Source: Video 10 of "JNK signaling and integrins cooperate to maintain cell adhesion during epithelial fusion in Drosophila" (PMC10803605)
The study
The authors film living Drosophila embryos during dorsal closure, the stage when the epidermis of the two sides closes the dorsal gap occupied by the amnioserosa, an extraembryonic tissue. They test how JNK signalling and integrins (the beta subunit Myospheroid, gene mys) affect each other.

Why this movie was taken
It is the mys1 heterozygous counterpart of a movie of mys1 mutants. The label reads mys1/+; Puc-Gal4/UAS-GFP. GFP reports expression of puckered (puc), a JNK target gene encoding a phosphatase that inhibits JNK; GFP decays slowly. One panel, time-lapse confocal, dorsal view, anterior left. Colours are a Fire lookup table of GFP intensity (dark blue lowest, white highest), not separate markers. Scale bar 50 µm. The printed clock runs from 00:00 to 18:45 over 76 frames, probably hours:minutes (about 15 min per frame); its unit is not printed, and the methods state 5 min intervals.

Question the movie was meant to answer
Where is the puc reporter seen in this embryo, and how does its signal change over time?

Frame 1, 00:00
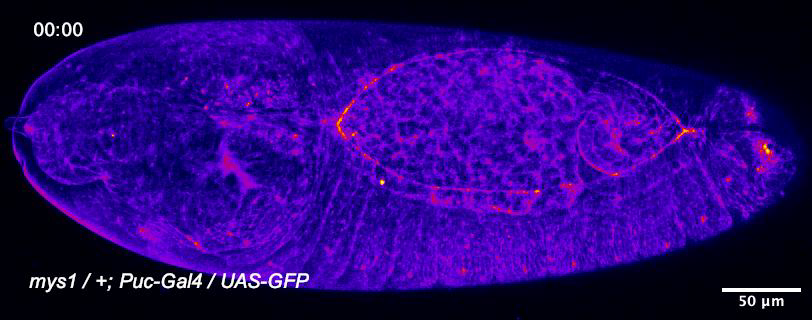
Dorsal closure is under way in this embryo: a large eye-shaped gap in the epidermis, roughly 220 µm long and 90 µm wide, is still filled by amnioserosa. In work on normal embryos, amnioserosa cells pulse, constrict and are lost, pulling the flanks inward. The leading-edge epidermal cells add a contractile actin cable, and their protrusions zip the two sides together from the corners (canthi). JNK acts in these leading-edge cells, switching on dpp and puc, and the Puc phosphatase then damps JNK. Integrins containing Myospheroid anchor tissues to matrix, including the amnioserosa to the yolk and to the epidermis. With one normal mys copy, this embryo should probably close, which makes it the comparison for mutants lacking Myospheroid.

The puc reporter already outlines the leading edge as a thin, uneven line, strongest at both canthi, where the flanks converge. That fits JNK-driven transcription in the row of cells facing the amnioserosa, although Gal4 delay and slow GFP decay mean it records past as well as current activity. The amnioserosa and lateral epidermis give only a weak, mottled signal, part of which may be autofluorescence or yolk. A small spot near the tail is even brighter than the canthi, and a branched patch in the head is moderately bright; I cannot identify their cells yet.

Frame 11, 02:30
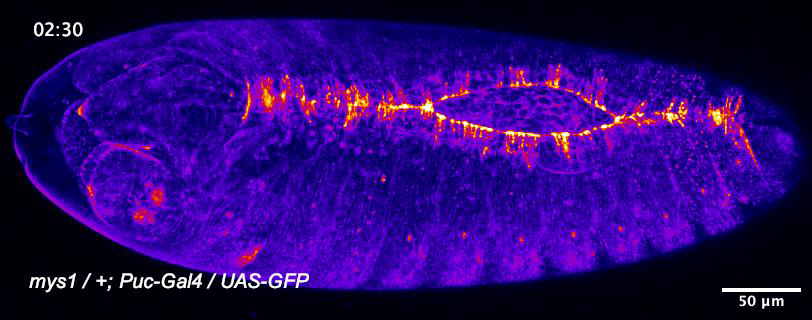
The epidermis is zipping shut from both canthi while the amnioserosa shrinks, so one normal mys copy is supporting steady closure so far. The gap has fallen from about 220 by 90 µm to 115 by 33 µm, with seams lengthening at both ends. Amnioserosa contraction and the actin cable probably supply much of the force, but neither is labelled here.

GFP rises strongly in the leading-edge epidermis. From about 00:45, short dorsoventral streaks extend from its margin, brightening in uneven clusters along both flanks. They are probably dorsoventrally stretched leading-edge cells filling with GFP, though cells behind them may contribute. The rise fits accumulated JNK-driven output, not necessarily increasing JNK activity. Fused seams stay bright, as slow GFP decay would allow, while the amnioserosa remains weak.

After 01:15 the anterior labelled epidermis advances about 55 µm over the head, consistent with head involution. The branched head patch fades meanwhile, perhaps by moving out of focus.

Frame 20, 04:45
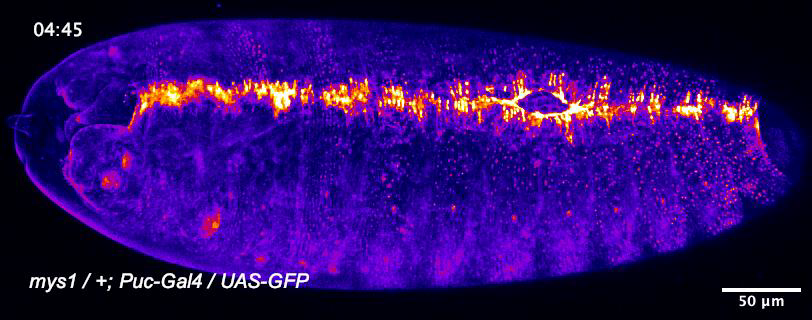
The epidermis is close to sealing the embryo. The remaining amnioserosa opening shrinks fairly steadily, from about 115 by 33 µm to 40 by 15 µm, while both canthi advance toward each other. One normal mys copy still supports zipping without visible tearing or detachment.

Fused seam cells brighten after they have left the open margin, notably in the anterior half, where separate clusters become a nearly continuous band. This refines my earlier reading: slow decay explains persistence, but brightening probably requires continued GFP synthesis or maturation, from earlier or continuing JNK-driven transcription. Cell crowding or better focus could add to it. Amnioserosa signal stays weak.

The anterior epidermal fold advances another 70 µm or so over the head, faster before 04:00 than after, carrying its reporter-positive edge forward as head involution continues. Fine puncta also become clearer across the posterior epidermis and in segmental bands farther forward; they may be developing cuticular hairs, so I would not read them as new puc expression.

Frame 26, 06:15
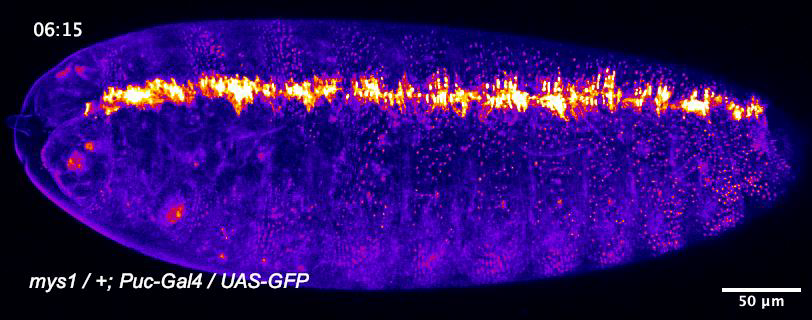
The epidermis completes dorsal closure: the last opening narrows to roughly 20 by 9 µm at 05:00 and is gone by 05:15, leaving a continuous seam with no visible gap or tearing afterward. One normal mys copy was therefore enough for closure in this embryo. The remaining amnioserosa has presumably been internalised, where it is known to degenerate, but its fate is not visible here.

The puc reporter does not switch off visibly with fusion. Over the next hour, the midline cells brighten and their clusters merge further, especially anteriorly and around the last closure site. GFP is probably still accumulating or maturing from earlier JNK output; continuing puc transcription is also possible, and near-saturated display limits comparison.

Head involution continues more slowly, with the dorsal fold advancing about 25 µm. Its reporter-positive margin shortens to a small remnant as the exposed gap between the head lobes closes. The reporter line bordering the tail fades after 05:30, perhaps through tissue movement out of focus.

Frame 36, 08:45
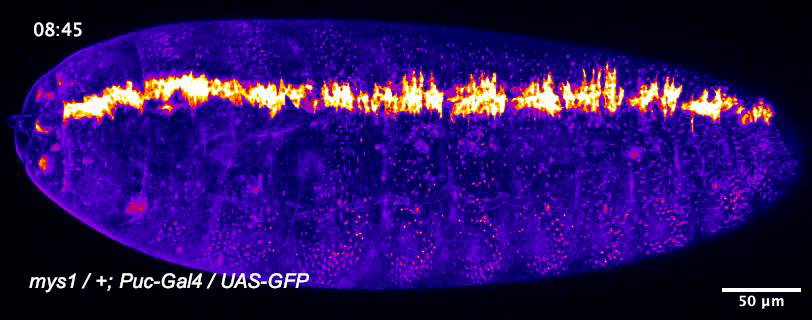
Head involution nears its limit as the dorsal epidermal fold draws forward over the head lobes. The front of the fused midline advances about 25 µm, most of it before 07:30, then slows sharply. The fold's edge shows as a faint transverse line from about 06:45, while the exposed lobes shrink beneath it. A small reporter-positive remnant separates from the seam and moves ahead with the head tissue, so it probably belongs to the head epidermis rather than the fused midline.

The closed dorsal epidermis stays intact while it is carried forward, so this mys1/+ embryo shows no late loss of adhesion. Midline cells keep gaining puc reporter more than three hours after sealing: the strongly labelled area grows by about 40% while the flank background falls slightly, so this is not a general brightening of the image. Anterior clusters merge further, whereas posterior ones resolve into repeated blocks with clearer gaps, probably reflecting segment boundaries or furrows. GFP must still be made or maturing, but that can trail JNK activity, so JNK output itself may be rising or falling. The signal does not spread into the lateral epidermis. Lateral puncta become more numerous until about 07:45 and only then fade, as hairs forming and maturing could.

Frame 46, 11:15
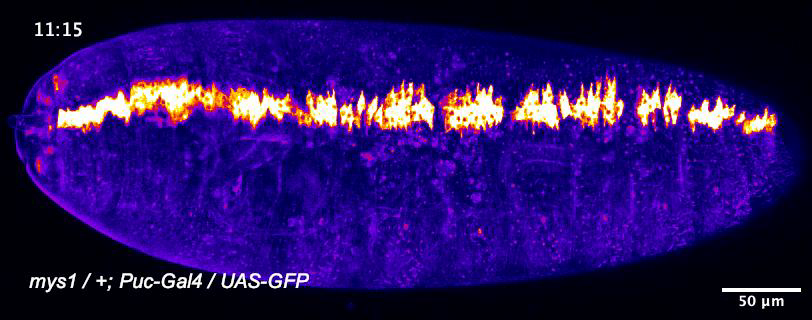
The closed epidermis is now mostly maturing rather than moving: head involution has nearly stopped, with the front of the fused midline gaining only about 5 µm. The seam stays intact six hours after sealing, so one normal mys copy also maintains the closed epidermis. Between 11:00 and 11:15 the seam along the whole trunk shifts about 7 µm toward the broader visible flank, its front only about 3 µm; this is probably rolling or an early muscle contraction, not renewed closure.

Midline cells still gain puc reporter until about 10:30, more slowly than before, then nearly level off, without spread into the lateral epidermis. Persistent GFP does not show that JNK is still active. Blocks hold their order while several gaps widen and sharpen, so unlabelled or weakly labelled cells probably lie between them. The main posterior gaps recur about every 35 to 42 µm, and several line up with faint transverse lines in the flank, so a segmental repeat is likely. Small dark holes inside the blocks may be GFP-poor organelles or cell apices.

Lateral puncta in segmental belts fade strongly, mostly by 10:30. If they are hairs or denticles, cuticle maturation could explain this, though a focus change could too. Faint rounded bodies beside the midline shift, and are probably internal tissue.

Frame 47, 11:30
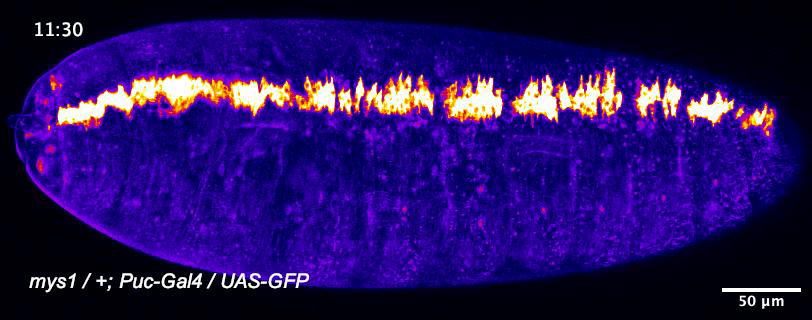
The closed embryo moves within its shell while the epidermis stays intact. The fused mid-trunk midline swings about 8 to 9 µm away from the broader flank, returning almost exactly to where it lay before the shift at 11:15. The posterior trunk moves about 5 to 6 µm, the tail 4 µm and the front of the seam 3 µm, and the front does not advance. This uneven, reversible movement suggests a bend or twist of the body more than rigid drift. An early body-wall muscle contraction is a plausible cause: in other embryos brief twitches begin at stage 16, before nerve-driven bursts (PMC3631234). Muscles are not labelled here, however, and so few frames cannot exclude slow rolling. The faint rounded bodies beside the midline also rearrange, with the brightest cluster dimming and weaker patches appearing nearer the seam. They are probably gut, fat body or other internal tissue moving through the focal plane.

The seam cells keep the order, spacing and jagged outlines of their puc-reporter blocks as they are carried along, with no tearing despite the movement. Their near-saturated GFP shows no clear new expression or loss, so it reveals nothing new about current JNK activity.

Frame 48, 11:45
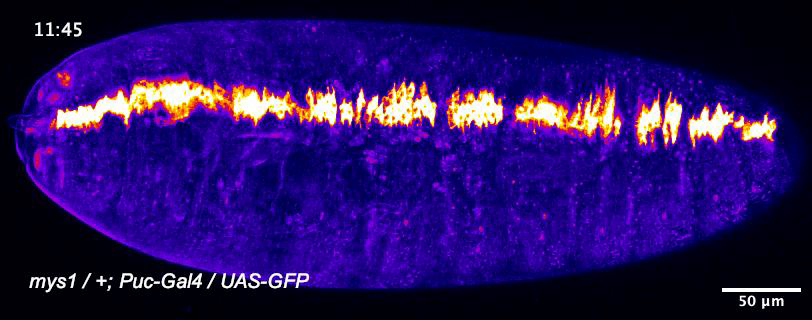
The late embryo is now moving more strongly, probably through muscle contractions. The trunk reverses again, back toward the broader flank: the posterior-trunk seam shifts sideways by about 13 to 15 µm within one frame, more than double its previous displacement. The mid-trunk moves about 7 µm, the tail about 8 µm, and the front of the seam about 3 µm. Such uneven back-and-forth movement favours bending or twisting of the body over the slow rolling I left open, although muscles are unlabelled and the sampling is too coarse to show individual twitches.

Midline cells are locally distorted as they are carried: two neighbouring posterior-trunk blocks look closer together, with slanted, smeared outlines, while the block behind keeps its shape. Motion during the scan could add to that smearing. The seam stays joined, so the epidermis in this mys1/+ embryo withstands the strain. The slight dimming there probably reflects movement or focus, not falling puc expression.

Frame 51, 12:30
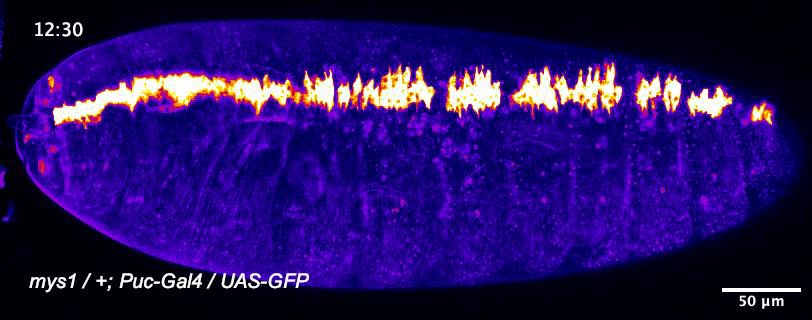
The late embryo recovers from the posterior-trunk distortion, then rolls or twists further. By 12:00 the bunched, slanted midline blocks have regained their upright outlines, spacing and brightness, so the smearing and dimming were transient movement effects, not damage or loss of puc expression. The posterior-trunk seam moves about 11 to 13 µm away from the broader flank in that step and pauses until 12:15. By 12:30 the whole trunk, mid-trunk included, moves about 8 to 9 µm more the same way. The tail then moves about 5 µm and the front of the seam 3 µm, so the trunk probably twists relative to the head, presumably through unlabelled muscles.

Near the tail, a gap opens in the reporter line between the last two blocks by 12:30, after the small labelled piece between them thins. The epidermis there probably folded or turned out of focus; nothing shows a tear. Rounded bodies and oblique lateral streaks become clearer, perhaps fat body and muscle or cuticle folds. The reporter otherwise stays midline-restricted, without revealing current JNK activity.

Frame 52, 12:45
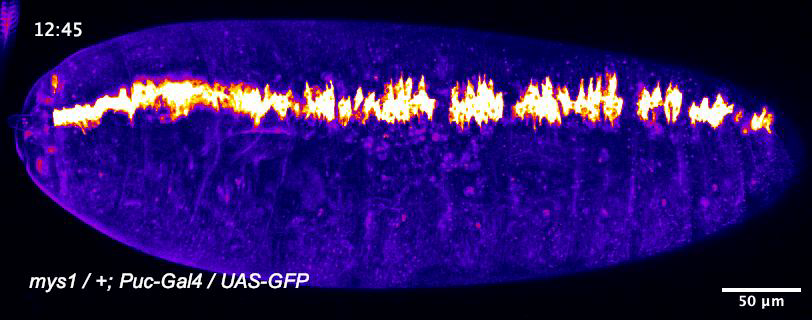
The late embryo rolls or twists back, undoing the turn seen at 12:30, with its trunk turning as a unit. The trunk seam shifts roughly 6 to 8 µm toward the broader visible flank, and streaks and spots in that flank move the same way by a similar amount, so the body wall rotates rather than the seam sliding over it. The tail moves about 5 µm and the front of the seam only about 2 µm, again fitting a twist relative to the head, probably driven by unlabelled muscles. The larval-like oblique streaks and an oval shadow in the anterior flank change in clarity, as tissue turning through focus would.

Near the tail, small reporter-positive pieces reappear in the gap seen at 12:30 as the roll is reversed. This supports the earlier reading of folding or tilting out of focus and argues against a tear. The other midline blocks keep their order, spacing and jagged outlines, so the mys1/+ epidermis stays joined. Their near-saturated GFP says nothing new about current JNK activity.

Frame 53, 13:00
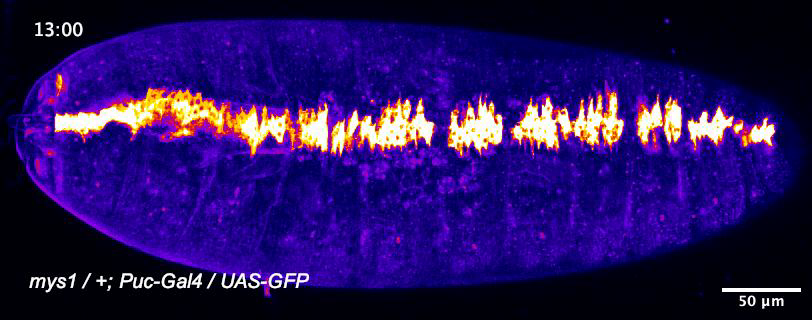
The late embryo makes its largest roll or twist so far, and its dorsal midline turns toward the centre of the view. The mid-trunk seam moves about 14 µm sideways in this interval, compared with 5 to 8 µm in the last. The tail moves about 7 µm and the front of the seam only about 2 µm, so the trunk again turns relative to the head. Rounded bodies and a lengthwise streak beside the seam shift with it, and a matching streak appears on the other side. These could be paired muscles or tracheae, but neither is labelled. Muscle contraction remains the likely driver.

In the anterior trunk, the broad reporter band dims and becomes patchy, with a thin piece lying apart along one side. The epidermis there has probably wrinkled or tilted out of focus where the twist is strongest; loss of long-lived GFP would not be so fast or local. Farther back, midline blocks keep their order, spacing and small internal holes, and no tear is visible in this mys1/+ embryo.

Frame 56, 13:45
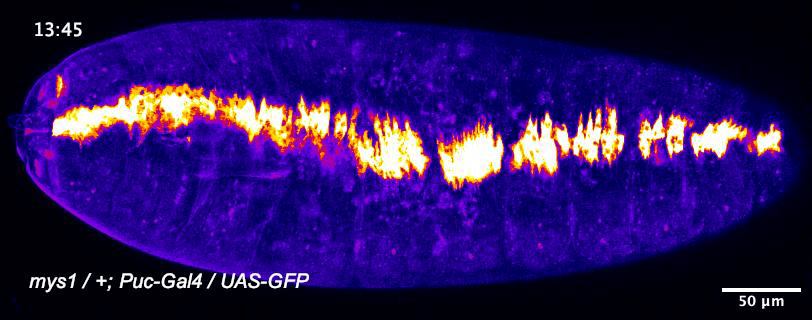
After half an hour with little displacement, the late embryo bends or twists sharply, probably by an abrupt, local body-wall muscle contraction. Between 13:30 and 13:45 the mid-trunk seam swings about 16 µm toward one flank, the blocks just behind it move roughly half as far, and the tail barely moves. The anterior trunk shifts slightly the opposite way, giving the midline an S shape. Spots in the flank beside the mid-trunk seam move only about 5 µm, so here the wall deforms locally rather than turning as a unit as it seemed to at 12:45.

Mid-trunk blocks become slanted and comb-edged and their small holes disappear, as compression or movement during scanning would cause. At the bend in front of them, the reporter is dim and smeared, probably where epidermis is stretched or tilted. The anterior band becomes more continuous, supporting the wrinkling explanation for its patchiness at 13:00. No tear is visible in this mys1/+ epidermis, and the changes are too abrupt to reflect puc expression.

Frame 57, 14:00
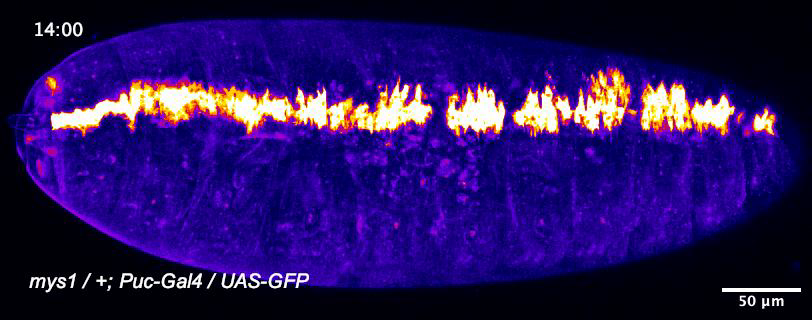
The late embryo releases the S-shaped bend and rolls back the other way, undoing much of its movement since 12:45. The mid-trunk seam swings about 25 µm away from the broader flank, the posterior trunk about 18 to 22 µm and the tail about 12 µm, while the front of the seam barely moves. Spots and rounded bodies in the flank shift the same way, so the body wall turns along with the seam. Such a fast reversal fits contraction and relaxation of unlabelled muscles better than passive drift.

Mid-trunk blocks regain upright outlines and small internal holes, and the dim bend in front of them becomes bright again, so that epidermis was strained or tilted, not torn. Farther back, two blocks now abut and one gains a dim, mottled fringe, probably from local compression and epidermis tilting through focus. The mys1/+ seam stays joined, and these quick, reversible changes reveal nothing about puc expression.

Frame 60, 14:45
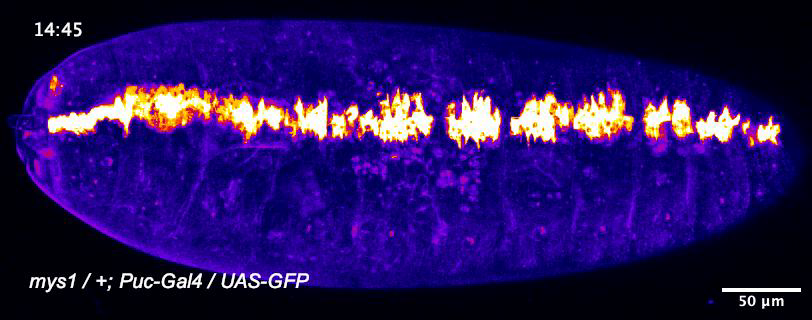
The late embryo's trunk relaxes from the local compression seen at 14:00 and then rocks back and forth. By 14:15 the two abutting posterior blocks have separated and the mottled fringe just in front of them has mostly gone, supporting compression and tilting rather than a change in expression. The trunk seam drifts up to a few micrometres toward the broader flank by 14:15, moves about 6 µm away from it by 14:30, then swings about 9 to 11 µm toward it by 14:45. Flank spots follow the last swing by a similar amount, so the body wall moves with the seam, while the front of the seam moves only about 3 µm. Repeated unlabelled muscle contractions remain the likely driver.

The anterior reporter band is patchy at 14:15, bright at 14:30 and patchy again at 14:45. It brightens when the trunk turns away from the broader flank and dims when it turns back. Long-lived GFP could not be lost and replaced so quickly, so this epidermis is probably tilting or wrinkling through focus. Transverse and oblique flank lines also sharpen, perhaps muscle, tracheae or segmental folds. The mys1/+ seam stays joined, with the reporter still restricted to its midline blocks.

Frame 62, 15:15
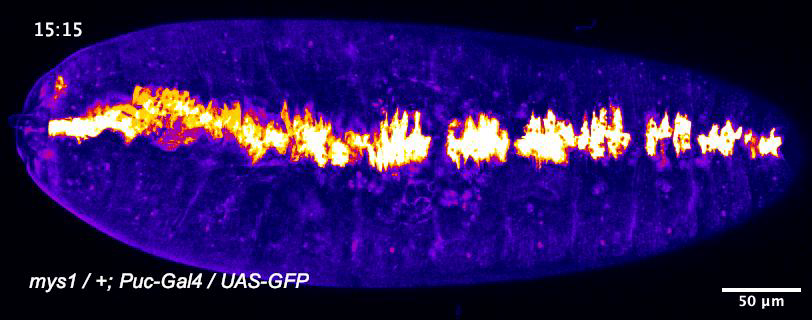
The late embryo's trunk swings again while its head stays nearly fixed, probably because unlabelled body-wall muscles contract. Movement is only a few micrometres until 15:00. By 15:15 the mid-trunk seam moves another 10 to 13 µm toward the broader flank, the tail about 8 µm and the seam's front about 1 to 2 µm. Rounded bodies beside the seam move about 9 µm, but spots farther down the flank only about 5 µm. Rotation of a curved body could produce this gradient, because motion on its side is foreshortened. That also weakens my 13:45 argument that slower flank spots prove local deformation.

The anterior midline slants steeply into the displaced trunk, and its reporter becomes dim and frayed with a faint fringe, as epidermis twisting or tilting through focus would. Several mid-trunk blocks lose small holes and draw closer together, probably through compression or scan motion. The mys1/+ seam shows no tear, and nothing here indicates changed puc expression.

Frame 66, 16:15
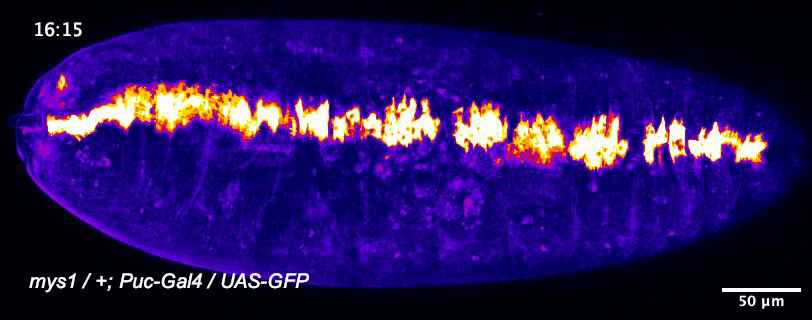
The late embryo shifts from whole-trunk swings to local, segment-by-segment twitches, as expected if individual body-wall muscles contract in turn, though muscles are unlabelled. The mid-trunk seam returns about 13 µm from its 15:15 bend in two stages, about 6 µm by 15:45 and most of the rest after 16:00. At 15:45 one block just behind it lurches about 11 µm toward the broader flank. By 16:00 that block is back, while blocks nearer the tail jump roughly 15 µm the opposite way; at 16:15 they return. The tail end also moves forward about 10 µm as mid-trunk blocks edge backward, so the rear trunk has shortened, probably through longitudinal contraction.

At 16:00 a faint copy of one block's serrated edge lies beside it, and the small head remnant appears as several pieces before becoming single again. The tissue probably moved while one optical stack was being collected, so twitches outpace the sampling. Some fringes and dim patches that I attributed to tilting, including those at 14:00 and 15:15, may have the same cause.

The mys1/+ seam stays joined, with no evidence of changed puc expression.

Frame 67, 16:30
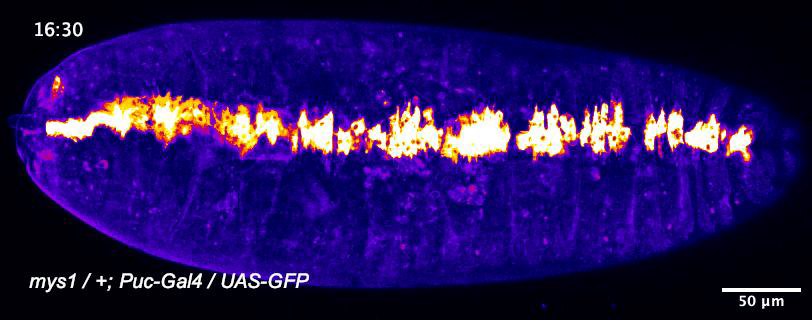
The late embryo's muscles probably keep twitching segment by segment, because neighbouring trunk regions move in opposite directions. The mid-trunk seam shifts about 7 to 8 µm toward the broader flank, while blocks in the rear trunk move about 5 to 9 µm the other way, leaving the midline straighter. The block just behind mid-trunk also extends or shifts about 6 µm headward and nearly touches the block in front. The tail end of the seam moves another 10 µm or so forward, but the blocks just ahead of it hardly move lengthwise. Transverse lines in the flank beside them sharpen, so the last segments probably shortened and folded through longitudinal contraction, though no muscle is labelled.

The rear-trunk block that was dim and mottled at 16:15 regains bright, separate outlines, again pointing to movement or tilting rather than lost GFP. The anterior band instead dims and shows more small holes, with a narrow break beside a faint underlying signal. This epidermis has probably wrinkled or tilted, as in earlier reversible episodes, but one frame cannot exclude damage. Elsewhere the mys1/+ seam stays joined, with no evidence of changed puc expression.

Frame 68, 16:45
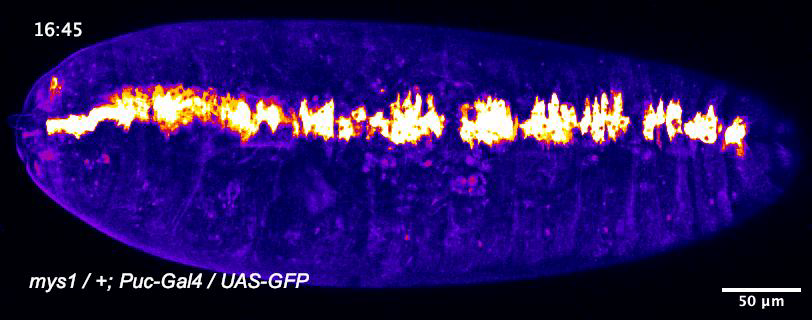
The late embryo's trunk rocks back, probably through further unlabelled muscle contractions. From mid-trunk to the rear trunk, the seam shifts about 7 to 8 µm away from the broader flank, the tail about 4 to 5 µm and the seam's front about 2 µm. The oval shadow and rounded bodies in that flank follow by about 4 to 5 µm, so the body wall turns with the seam.

Just behind mid-trunk, two midline blocks that nearly touched are now separated by a dark gap of about 10 µm. The rear block's dim front fringe is gone and its back edge lies about 5 µm nearer the tail. Weakly labelled epidermis between them has probably stretched or unfolded, though the fringe may have been a motion artefact. The surrounding wall shows no tear.

The anterior band regains a brighter, continuous outline and its narrow break is no longer visible, favouring wrinkling or tilting over the damage I left open at 16:30. These reversible changes do not indicate altered puc expression.

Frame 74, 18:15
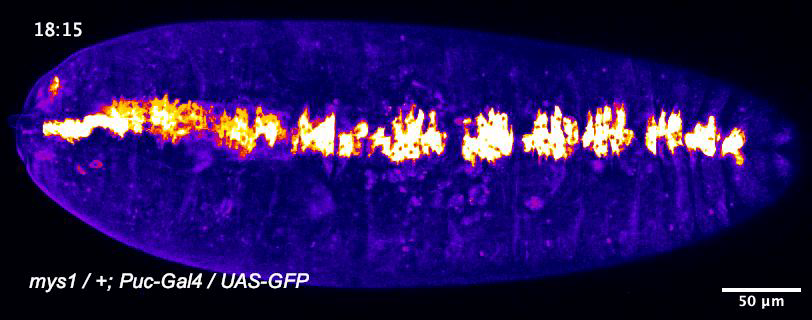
The late embryo becomes quieter, with a few trunk shifts separated by a still period; in other late Drosophila embryos, early movement comes in episodic bursts (PMC3631234). The mid-trunk seam moves about 3 to 4 µm toward the broader flank at 17:00, returns by 17:15, then swings out about 7 to 8 µm by 17:30. It holds nearly still until 18:00 and shifts another 4 µm by 18:15. Unlabelled muscles remain the likely driver.

At 17:00 a dim front fringe reappears on the block just behind mid-trunk and is largely gone by 17:15, again suggesting brief strain, tilt or scan motion. The roughly 10 µm gap ahead of it otherwise persists, so probably lies over weakly labelled epidermis.

Unlike its earlier flicker, the anterior reporter band stays dim and patchy from 17:30, dimming further by 18:15. The trunk is held turned toward the broader flank during this time, and since 12:30 the band has tended to dim whenever the trunk turns that way. Sustained tilting is therefore the likelier cause, but gradual GFP loss is also possible. Most other blocks stay bright, and the mys1/+ seam remains joined.

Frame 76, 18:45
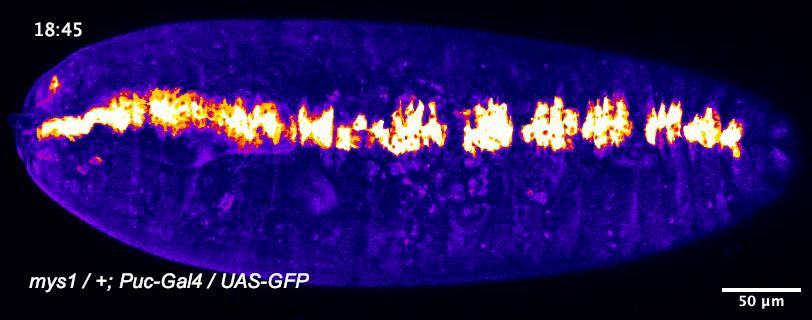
The late embryo's trunk rocks back gently, probably through further weak contractions of unlabelled muscles. The mid-trunk seam moves about 5 µm away from the broader flank, mostly by 18:30, and rounded bodies in that flank follow by about 4 µm, so the body wall turns with it. The front of the seam holds until 18:30, then advances about 5 µm, perhaps through local head movement or stretching.

The anterior reporter band steadily brightens and fills its patches as the trunk turns back. This argues against the gradual GFP loss I left open at 18:15 and supports reversible tilting or wrinkling. The other midline blocks keep their pattern.

By the end, the mys1/+ epidermis has stayed joined for more than 13 hours after sealing. The puc reporter, which began along the leading edge and brightened through closure, still marks the fused midline, but stable GFP and a near-saturated display cannot show when JNK activity ended.

